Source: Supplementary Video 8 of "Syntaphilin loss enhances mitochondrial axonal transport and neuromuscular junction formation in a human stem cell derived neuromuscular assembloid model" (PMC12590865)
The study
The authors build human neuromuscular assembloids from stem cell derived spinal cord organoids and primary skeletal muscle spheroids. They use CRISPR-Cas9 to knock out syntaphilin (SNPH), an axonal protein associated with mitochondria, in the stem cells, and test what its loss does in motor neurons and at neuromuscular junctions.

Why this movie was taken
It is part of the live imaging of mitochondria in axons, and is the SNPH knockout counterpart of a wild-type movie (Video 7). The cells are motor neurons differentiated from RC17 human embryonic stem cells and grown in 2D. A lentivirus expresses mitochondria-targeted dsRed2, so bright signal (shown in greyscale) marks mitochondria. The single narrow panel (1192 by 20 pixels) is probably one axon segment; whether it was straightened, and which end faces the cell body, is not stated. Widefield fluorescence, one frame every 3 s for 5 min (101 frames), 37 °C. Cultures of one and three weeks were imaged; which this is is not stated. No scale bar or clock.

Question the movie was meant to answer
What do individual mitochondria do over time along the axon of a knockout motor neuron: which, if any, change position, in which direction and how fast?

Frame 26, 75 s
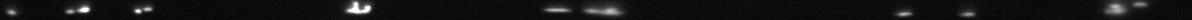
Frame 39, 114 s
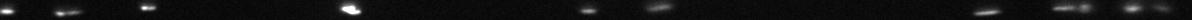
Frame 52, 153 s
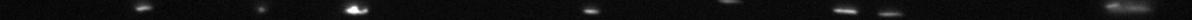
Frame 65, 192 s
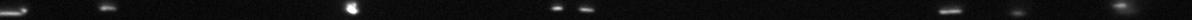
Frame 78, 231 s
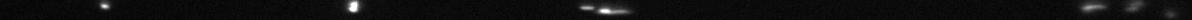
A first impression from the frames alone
Slow or parked mitochondria start running after another overtakes them in the same direction. Seen in three places. Around 102 s a small runner reaches the nearly still nearer member of the distant pair, and one body then runs on with nothing left behind. Between 171 and 186 s a dot passes the parked rod near the crowded end, and the rod starts the same way. Near 231 s the long runner overlaps a small mitochondrion that had been waiting or creeping for tens of seconds; the small one then makes a large advance by 240 s, drops behind and creeps. Inference: a moving mitochondrion may hitch a neighbour briefly through membrane contact, ER linkage or shared motors, mobilising it without fusion. Separation in the third case favours transient attachment. The cluster core and mid-axon body are passed many times without moving, so passage would free only weakly held organelles. Spontaneous restarts and identity swaps remain alternatives.

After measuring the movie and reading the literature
Passing mitochondria may briefly carry parked neighbours
In one filmed nerve fibre, two of nine times that a moving mitochondrion passed a slow or parked one the two travelled on together for a few seconds; in the other seven they did not, and chance timing is not ruled out.

The test this claim needs, whether parked mitochondria restart more often after being overtaken than otherwise, could not be run: one axon holds too few organelles and none carries a mark. What follows is description.

The first reader named three places where a slow mitochondrion seemed to start running after another overtook it. Two hold as joint travel. I listed nine same-direction passages in this knockout axon from frame 31; joint travel occurred in two and not in seven.

Near 102 s a small runner reaches a slow body. One body follows, with the summed signal (13.0k against 9.0k plus 3.8k), and runs for three frames, leaving nothing behind. Near 231 s a long runner meets a small organelle. For two frames there is one longer body; then the small one reappears alone about 100 px further on while the runner continues. The runner's front keeps its pace and only its rear is lengthened, so the small one probably rode behind. In the third place, the rod makes its main step 9-12 s after the dot has gone.

Several measurements go against a causal reading. Both passengers make large jumps unaccompanied, about 73 px in one and 30-39 px in the other, and both were mobile shortly before. The joint signal near 231 s falls somewhat short of the sum. The composite near 102 s moves more slowly than the dot had. None of the three cases shows lasting, free running.

The wild-type movie gives mixed evidence. One long runner passes seven parked bodies and three shift its way. Two of these are normally quiet and later return, but they stay displaced or move further after the runner has visibly left; the third had begun moving before it came. Four do not follow, one going the other way, and smaller runners passed two bodies earlier without effect. So neither an elastic anchor nor a genotype difference can be claimed.

Brief coupling is my best explanation, at 45%, with coincidence close behind at 40%. Contact, summed signal and later separation are seen; cause and linkage are untested.

The paper reports fraction moving and speed only (Fig. 2, Supplemental Fig. 8, macro) and I found no account of encounters. The nearest opened work shows fusion and fission between moving and stationary axonal mitochondria (PMC4705540); carrying and dropping a parked one is what remains, seen clearly once. The kiss-and-run study most likely to describe it was closed to me. Fast two-colour photoconversion imaging would decide.

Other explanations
1. Coincident independent movement on the same track, 0.4. For: unaccompanied jumps by both passengers, 7 of 9 passages without effect, no restart-rate control. Against: matched travel for about three frames in case 3 starting in the frame of contact. It is the best account of case 2.

2. Identity swap or unresolved overlap, 0.1. Within the merged body of case 1 it cannot be excluded (no later separation). In case 3 the threefold difference in signal argues against it.

3. Drift, focus or repeated frames, 0.05. Step correlations between parked bodies are at most 0.13 in size and the wild-type neighbour at 577 stayed still.

Within coupling, not separable here: fusion then fission (known in axons); adhesion without fusion (case 3 parts at near-original sizes; the case 1 body had earlier touched another in frames 5-9 and parted); steric push or local axon deformation by a bulky runner, which best fits the wild-type shifts that outlast contact.

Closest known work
Nearest opened: PMC4705540, fly motor axons. Moving and stationary mitochondria fuse and divide regularly (27 of 35 events), resembling kiss-and-run. Same: contacts between moving and parked mitochondria with size changes. What is left as new: the parked one being carried about 100 px and dropped, seen once clearly (case 3).

PMC6579510 (opened), zebrafish axons: moving mitochondria pause or slow near a stationary one. Effect on the runner; none on the parked one in the passages read.

PMC8216566 (opened): model with exchange by transient fusion on passage; whole-organelle restart has a fixed rate independent of passage.

PMC13131547 (opened): simulated steric jams between opposing mitochondria; no towing in passages read.

PMC9626967 (opened): review citing Liu et al. 2009 on kiss-and-run and motility; that paper (PMC2771091) could not be opened and may already describe this.

Abstracts only: PMC11318672, mitochondria hitchhiking on ER; PMC6890474, RNA granules hitchhiking on lysosomes.

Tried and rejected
Case 2 as joint travel: rejected. Overtaking as a trigger of lasting movement: 0 of 3. Wild-type recoil as proof of an elastic anchor: withdrawn, because both quiet bodies stayed displaced or moved further after the runner had visibly separated. Whole-strip drift: rejected. Not run: restart rate with versus without passage, same- versus opposite-direction passage, and any formal chance calculation. The wild-type background windows overlap in time and the events were chosen by eye, so they give no P value. Automatic tracking failed for the bright knockout cluster and mid-axon body (3-8 isolated frames); their stillness rests on the kymograph and component positions. The last part of a check stopped with an error; wild-type bodies near 67 and 1100 rely on checks, and knockout paths were rerun in a check.

